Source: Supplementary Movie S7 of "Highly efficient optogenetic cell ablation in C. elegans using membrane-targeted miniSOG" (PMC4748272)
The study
The authors work with miniSOG, a genetically encoded protein that makes reactive oxygen species under blue light, in living C. elegans. They target it to different places in the cell, express it in different tissues, and test what illumination does to those cells and to the animals.

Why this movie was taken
It is the body wall muscle test. Transgenic worms carry Pmyo-3-PH-miniSOG: the myo-3 promoter drives expression in muscle, and the PH domain targets miniSOG to membranes. The view is greyscale transmitted light of whole worms (dark) on an agar plate; no fluorescent marker is shown. Left panel, labelled 'before illumination'; right panel, labelled 'after illumination', immediately after 4 min of blue light (460 nm LED, pulsed at 2 Hz, about 2 mW/mm2). The light treatment itself is not filmed. Both panels carry a clock from 00:00 to 00:29, probably minutes:seconds (the legend says only 'Time: min'). No scale bar. Whether the same individuals appear in both panels is not stated.

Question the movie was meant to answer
How do the posture and movement of these worms compare before and after blue light?

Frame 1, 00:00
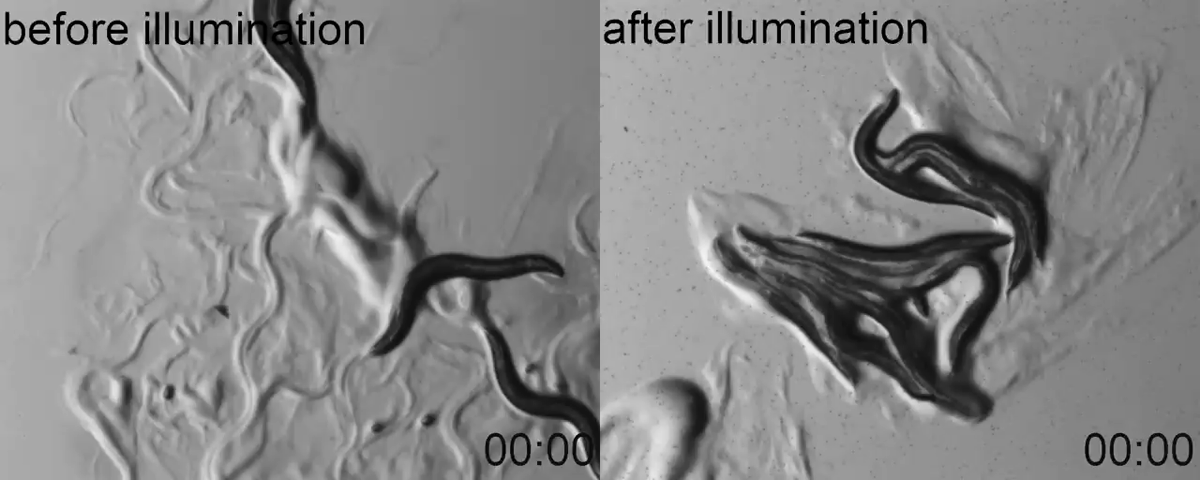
Each worm crawls using body wall muscle, 95 cells arranged in four longitudinal strips beneath the cuticle. In wild-type animals, motor neurons excite the muscle on one side of the body with acetylcholine while GABA relaxes the other. Because pressurised body fluid and cuticle resist shortening, the alternating contractions bend the worm and travel along it as a wave. Here the muscle itself carries miniSOG, tethered to membranes by the PH domain. Blue light makes its flavin cofactor generate reactive oxygen species next to membrane lipids and proteins, so the experiment asks whether oxidative damage in muscle alone can disrupt movement, even with the nervous system not targeted.

Before light, the worms hold smooth, shallow bends, and winding grooves across the agar surface record earlier undulating travel, so expressing miniSOG has probably left the muscle able to drive crawling. After light, several worms lie packed side by side in two clumps, some fairly straight and others sharply bent or hooked, with few sinuous tracks around them. That would fit muscle that no longer produces a coordinated wave, but worms may also have been gathered together for illumination, and one frame cannot separate paralysis from a pause. Whether bends propagate in the next frames will decide.

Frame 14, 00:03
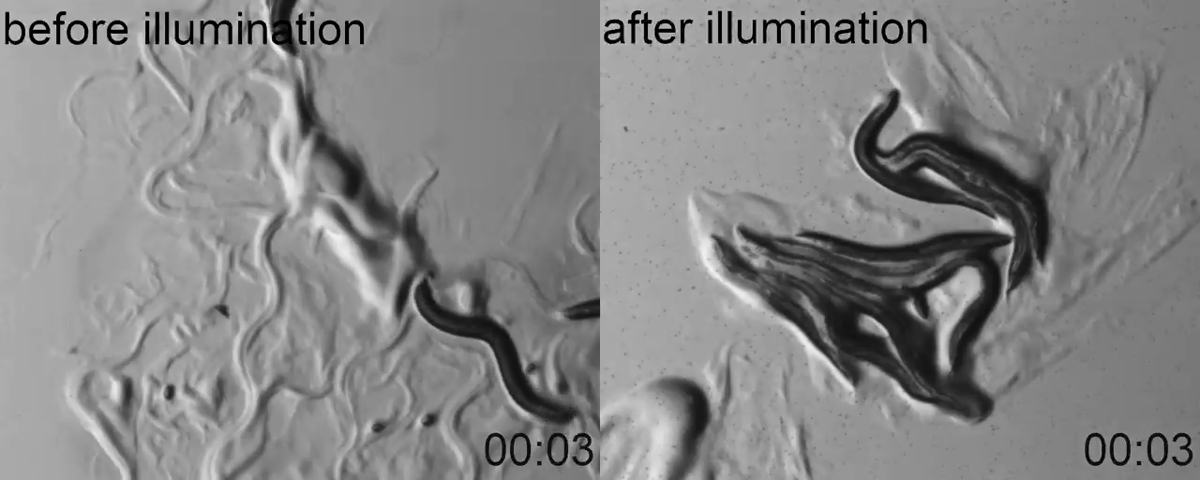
Before light, miniSOG-expressing body wall muscle is producing a working travelling wave. One worm curls its leading end sharply, and the rest of its body follows through that same bend until it has almost left the view within about 3 s, leaving a fresh groove. This is how undulation gives thrust: each muscle segment contracts in turn as the wave passes backward, pushing against the groove wall. A neighbour advances, slips back slightly, then advances again, probably a brief reversal as the nervous system switches between its forward and backward motor circuits. A third worm, above the deepest grooves, swings its tip outward and then withdraws.

After light, no worm crawls and no bend travels over the same 3 s. The one clear change is small: a blunt end at the edge of the lower clump turns slowly sideways by about a third of a body width. A pause shared by all of them now looks less likely than loss of effective contraction along the body, probably from oxidative damage at muscle membranes, but that tip suggests some contraction remains. Held bends alone cannot show whether the rest of the muscle is limp or locked in contraction.

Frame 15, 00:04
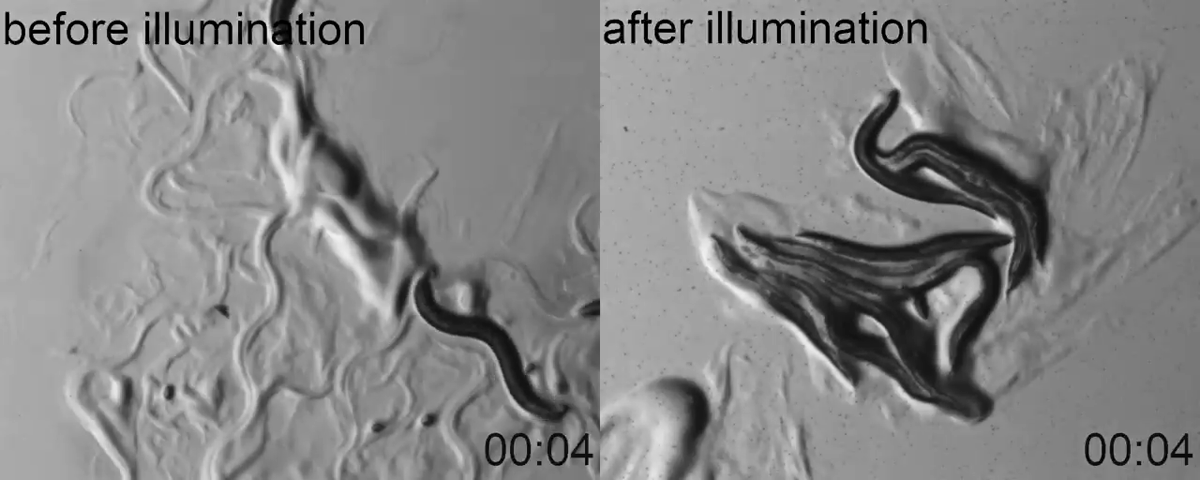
Before light, the body wall muscle is still passing bends along the body with little slip. The departing worm draws more of its trailing end out of view along its existing groove. Its neighbour slides a small fraction of a body length along its own curved path, toward the heavily grooved agar. Its S-shape stays almost fixed on the agar as it slides, so each muscle segment is taking up the curvature of the one ahead. The end farther from the grooved area also flexes slightly, which shows local muscle control there. Which end is the head is not clear, so this could be slow crawling or another short reversal chosen by the motor circuits.

After light, no worm changes posture, including the hooked one with a free end. This step lasts only about a third of a second, so it adds almost nothing to the case for failed muscle drive and does not separate limp from contracted muscle.

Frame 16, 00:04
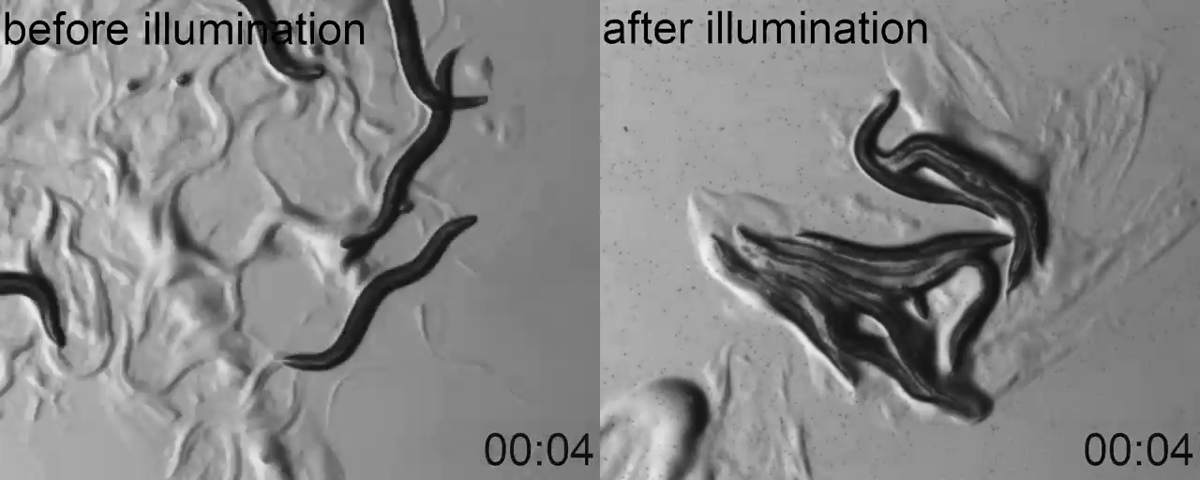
The untreated body wall muscle cannot be credited with the large change here, because within the same second the view was moved to a neighbouring part of the plate. The groove network and two small specks shift together, and the neighbour's bent end shifts with them, so that worm has barely moved on the agar. The new area adds more miniSOG-expressing animals. One lies fully in view in a smooth S with alternating bends, and others are curved or lie across one another. Such shapes fit muscle strips contracting out of phase on the two sides of the body, but a still posture does not prove a moving wave. The dense winding grooves around them suggest that the crawling seen earlier is common in this population.

After light, every worm keeps its hooked or straight shape, with no flexing at the free ends. That is consistent with failed muscle drive, but adds little over so short an interval.

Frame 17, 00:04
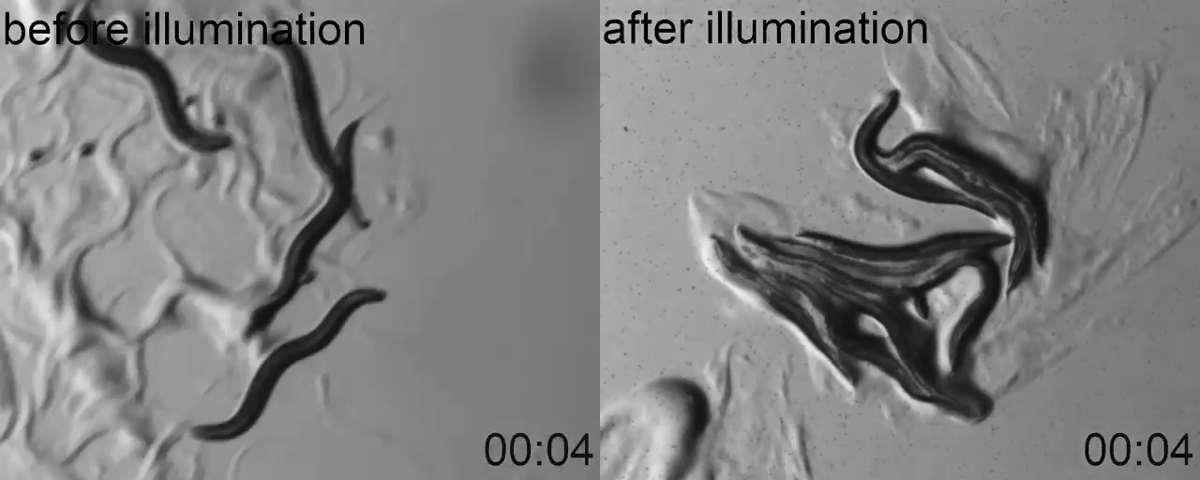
Before light, the miniSOG-expressing body wall muscle makes a fast, local bend. Where two worms cross, a free, blunt tip swings from pointing out over clear agar to lying alongside the other body, while a tapered end beside it stays where it was on the agar. The blunt tip most likely belongs to the worm lying on top and is probably its head; the taper looks like part of the second worm underneath, although the crossing hides the join. Known wiring would allow this: head muscles receive finer motor control than the rest of the body, so a worm can steer or probe without advancing.

Measured against the grooves, since the view was moved again, the S-shaped worm slides slightly toward ungrooved agar, its leading tip bending as its rear follows. That supports a propagating wave in the worm whose posture alone was inconclusive earlier. Its neighbours barely move, so short pauses also occur without light.

After light, no worm visibly flexes, even at the free hooked end, but a third of a second is too short to call local bending lost.

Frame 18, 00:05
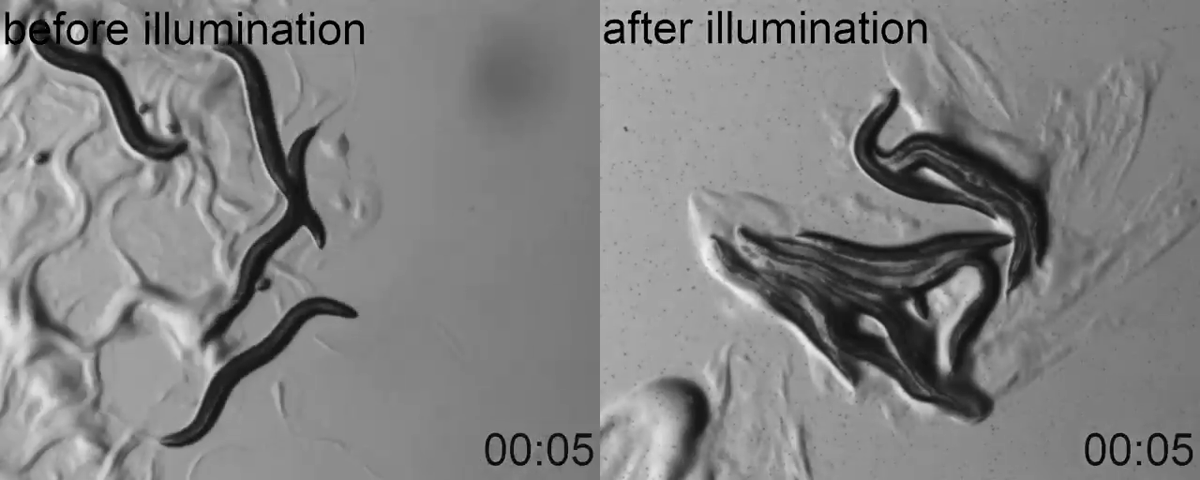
Before light, the miniSOG-expressing body wall muscle of the S-shaped worm is passing a new bend backward. Measured against the grooves, because the view moved again, the worm slides a small fraction of its length toward ungrooved agar. Its leading tip turns over to the opposite side, and the crest of that bend stays nearly fixed on the agar as the body advances past it. Its rear follows by a similar distance, so the wave is producing thrust with little slip. Motor neurons are probably starting the bend at the front, with stretch feedback helping to pass it on, as known from other work.

At the crossing, the upper worm's blunt tip now reaches slightly farther past its neighbour, probably continued head probing, while the tapered end beside it is almost still. A nearby worm curls its tip a little while its body stays put, so activity differs between animals.

After light, no body moves over this third of a second. One tip in the upper clump, at the end away from the hook, may begin to turn slightly, too little to interpret yet.

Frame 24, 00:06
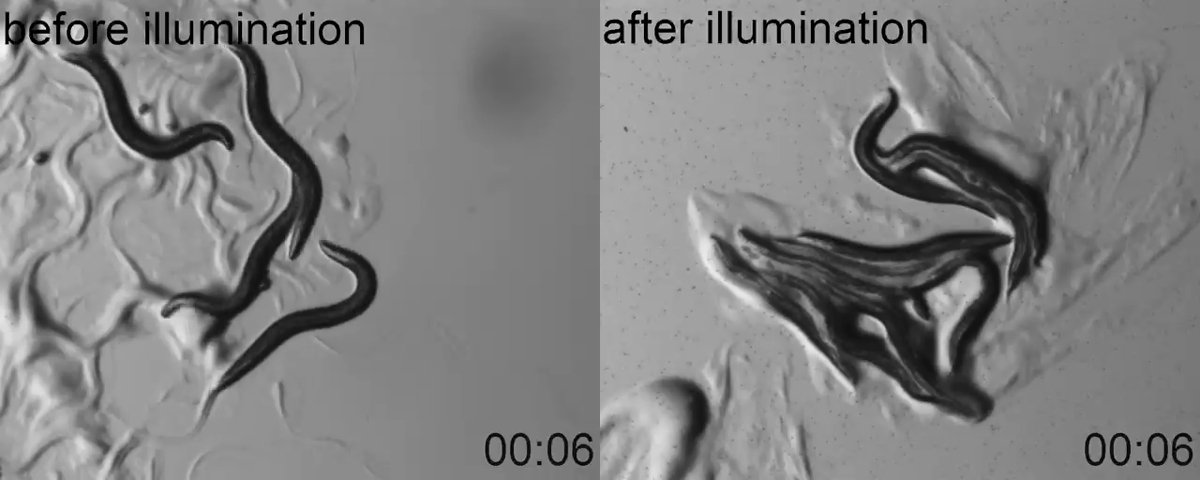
Before light, miniSOG-expressing body wall muscle is now driving forward crawling in several worms at once, so the earlier stillness of some was a pause. The S-shaped worm swings its leading tip to the opposite side and deepens the bend into a hook while its rear follows the same path, leaving a fresh groove. The worm nearest the dense grooves also advances, its tip turning one way then the other as new bends start at the front.

In the crossing pair, the lower worm's taper draws in as a pointed tip emerges at its far end, fitting forward sliding. The upper worm's tip comes very close to the hooked worm's, then swings away, perhaps a touch-evoked head withdrawal or just a search movement.

After light, no worm slides and no bend travels, yet two free tips flex. The hooked worm's tip bends over to the other side by about a third of a body width, and a tip at the opposite end of that clump curls sharply. These worms are therefore alive and some muscle near those tips can still contract, although the bends do not spread into the body. If the tips are heads, the head may be partly spared: head bending can persist when body movement fails, as in unc-3 mutants (PMC3614513).

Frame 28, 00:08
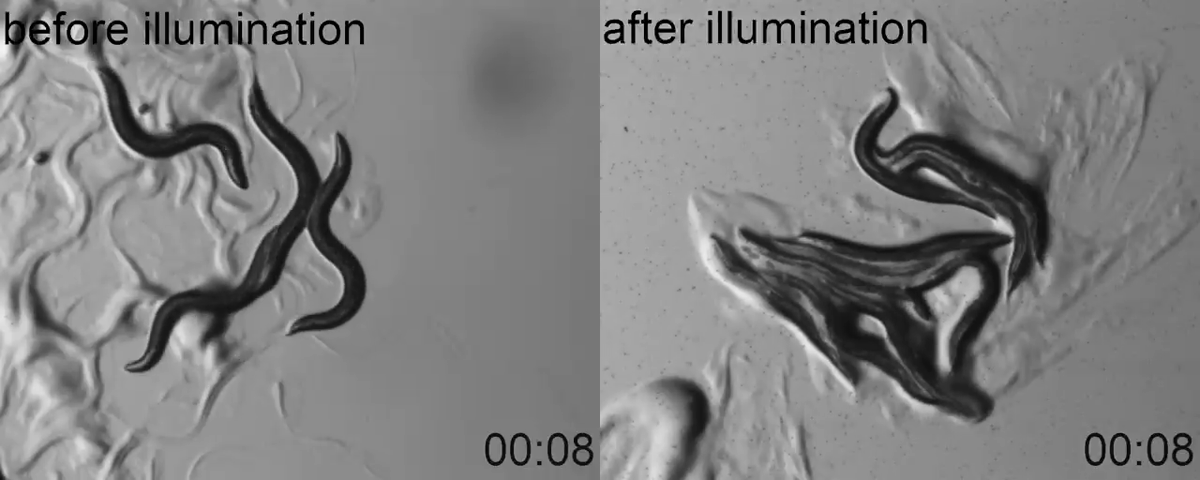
Before light, miniSOG-expressing body wall muscle sustains coordinated forward crawling in all four worms in view. The formerly hooked worm advances about a third of its body length: its head extends past a neighbour's flank and then starts a new bend the other way, while its rear leaves the groove. Its main bend stays almost fixed on the agar as successive muscle segments pass through it, so the contraction wave produces thrust with little slip. It shows no reversal on contact, which makes my earlier touch-withdrawal suggestion less compelling, though that concerned another worm.

In the crossing pair, the lower worm's head swings down and then outward as it advances. The upper worm's pale head folds onto that body and slides forward along it, its tail following in its own path. The worm nearest the dense grooves turns its head and advances, then slows, probably from a brief drop in motor drive.

After light, no worm crawls. The curled tip in the upper clump begins to straighten again, while the hooked worm's tip stays bent over. A bend that forms and relaxes within about two seconds is active or at least reversible, so muscle near that tip is not locked, even though the bodies hold their shape.

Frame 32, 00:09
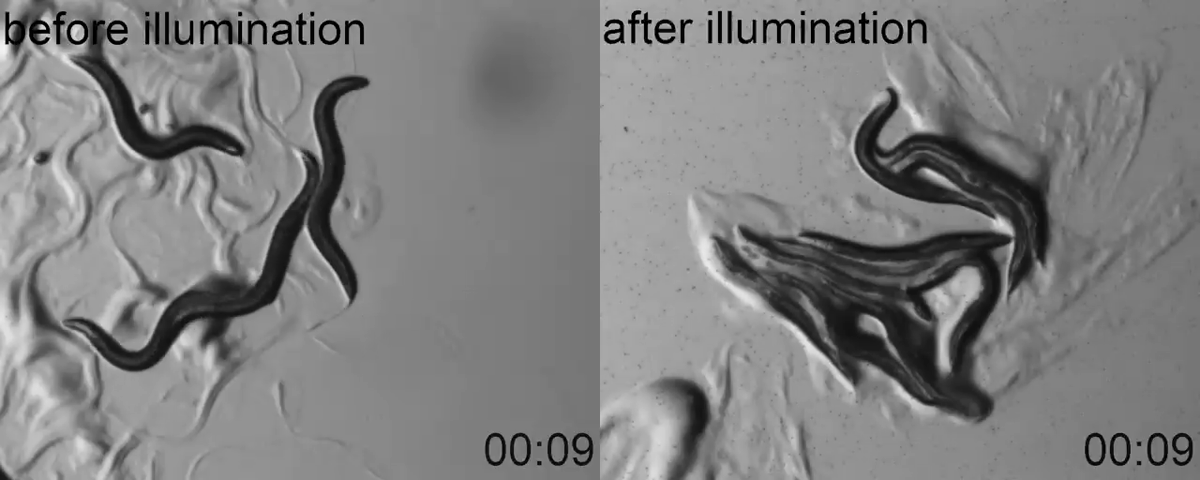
Before light, the miniSOG-expressing muscle is powerful enough to drive worms along each other while they touch. The worm on the ungrooved agar advances about a quarter of its body length, its head swinging to the opposite side to start a new bend while its tail draws in along its own path. In the crossing pair, the upper worm's tail pulls further, leaving a narrow groove as its body slides along its neighbour. The lower worm's head hooks back, adding a new bend. The fourth worm straightens its head but makes no clear advance and may slip slightly backward, so forward drive is again uneven between animals.

This sliding matters for the after-light clumps: a shared water film can hold worms side by side by capillarity, but here contact does not stop active muscle. No illuminated worm slides along a neighbour or passes a bend. The tip that had curled finishes straightening, and a short end inside the lower clump shifts slightly. Because tips that protrude can move while bodies do not, crowding remains a possible contributor, but weak drive along the body is the more likely cause.

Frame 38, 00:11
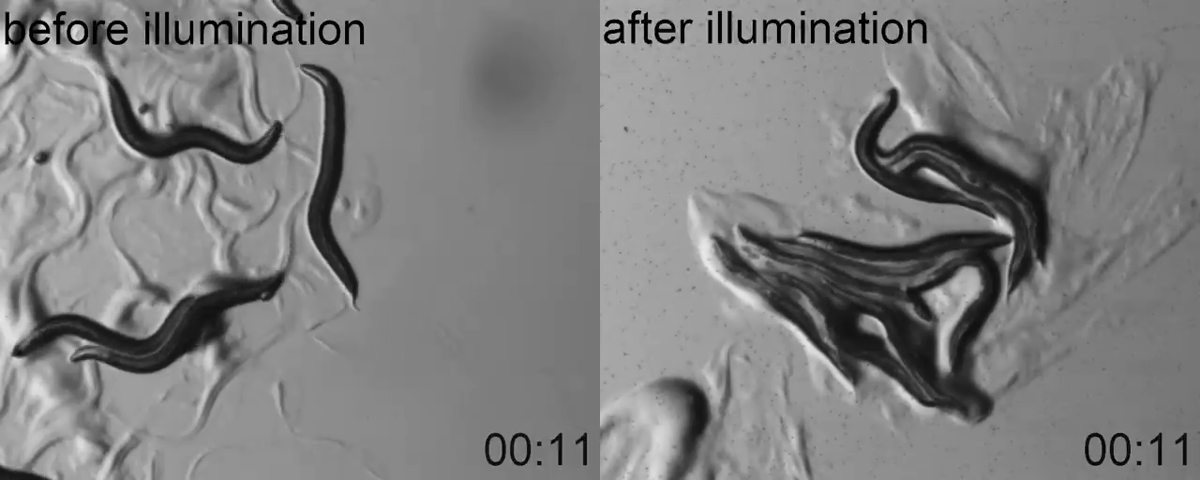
Before light, the miniSOG-expressing muscle can drive waves in either direction. The worm on the ungrooved agar first pushes its head outward as its tail draws up along its path. It then backs up, its tail re-entering the groove it had just left while its head retracts, swings through the body axis and curls to the opposite side. The net displacement is small, but this is a brief reversal with a change of heading. In other work, such switches come from command interneurons handing drive from forward to backward motor neurons.

The fourth worm resumes forward crawling, its head steering as its body follows. In the overlapping pair, one tail withdraws far along its own groove, while a second head swings out from underneath and settles beside its neighbour. Both most likely belong to the same worm, the one that had been lying on top.

After light, no worm crawls or reverses, so the failure is not just missing forward drive. The hooked worm's tip does swing back toward its earlier position, and a small tip starts to stand out from the lower clump's margin. Local bending at the ends thus survives where whole-body waves do not.

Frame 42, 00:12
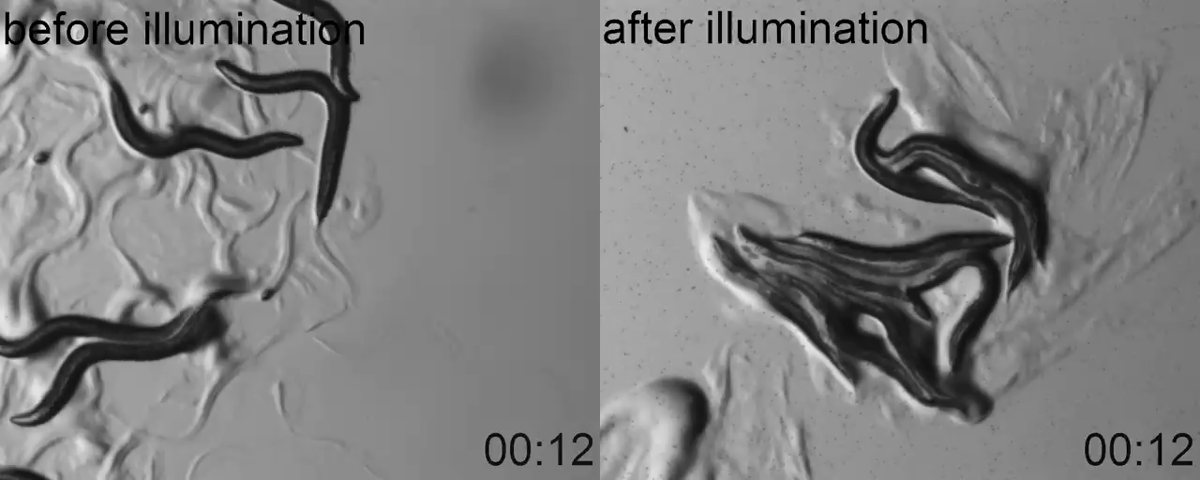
Before light, the miniSOG-expressing muscle turns the brief reversal into a completed reorientation. The worm on the ungrooved agar bends its head sharply toward the grooves and drives its body through that turn, drawing its tail about a third of a body length along its path. Its leading tip then curves the opposite way, so a new bend begins before the first has passed. In other work, reversals are often followed by such steep turns, especially long ones (PMC3614513). If the grooved area is food-rich, which isn't shown, the turn could return the worm to it.

The overlapping pair crawls the same way, both heads extending as a tail withdraws past a small dark object that stays behind. The fourth worm swings its head outward with little advance. A newcomer's tip meets the turning worm, too late to judge a touch response.

After light, the bodies keep their posture and no bend travels. Only slight changes occur at tips: the hooked end finishes swinging back, and the tip at the lower clump's margin stands out a little more.

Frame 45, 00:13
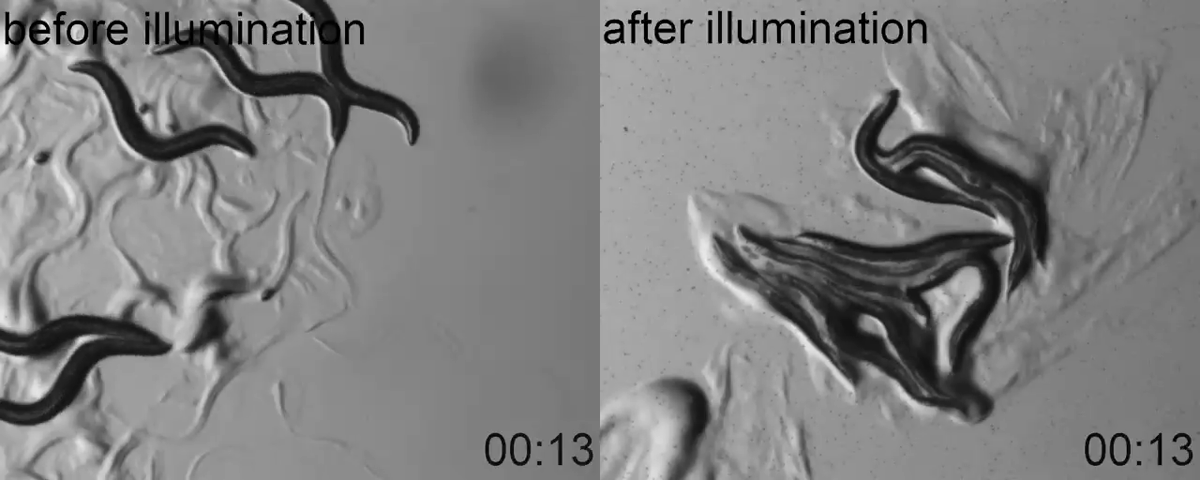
Before light, the miniSOG-expressing body wall muscle is driving different motor programmes side by side. The newcomer, whose tip had just met the turning worm, shows no withdrawal. Its head pushes past its neighbour onto clear agar, first flexing one way, then curling to the other side, so this contact did not trigger a reversal. The turning worm completes its change of heading: its head extends further over the grooves as its tail draws through the same bend, leaving a thin trail.

The fourth worm instead backs up by roughly a fifth of its body length. Its head end flexes, retracts and curls the other way while its opposite end pushes out. No contact with the neighbour in front is visible, so a spontaneous or sensory-evoked switch to backward drive is possible. The overlapping pair continues forward, one tail emerging cleanly from the mound of debris or agar.

After light, no worm slides and no bend spreads. The short end inside the lower clump begins to curl at its tip, after having leaned slowly outward over the preceding seconds, so weak local contraction continues there.

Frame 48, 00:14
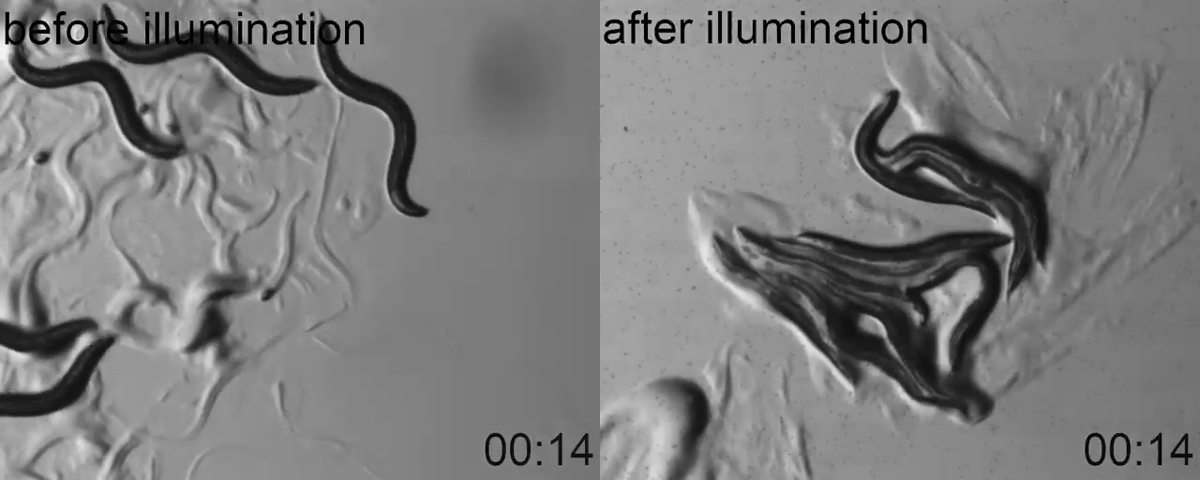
Before light, miniSOG-expressing body wall muscle pulls crossed worms apart without interrupting their waves. The newcomer drives farther onto clear agar: its head completes one bend, then its tip turns outward to start the opposite one, while the first bend stays almost fixed on the agar as the body passes through. Beneath it, the turning worm draws its tail out of the groove and free of the crossing, so its contraction overcomes contact friction and any capillary hold.

The fourth worm keeps sliding away from the crossing by about a third of its body length, its leading end bending sharply as the other end retraces its path. The end now trailing is the one that steered with alternating bends during the earlier advance, so it is most likely the head and this is a sustained reversal, with a backward wave starting at the tail. The overlapping pair also withdraws both visible ends.

After light, no worm separates from its neighbours or moves along. The short end inside the lower clump swings back abruptly within about a second, the quickest movement so far in that panel. A bend this fast needs working muscle near the tip, yet the rest of that body does not follow.

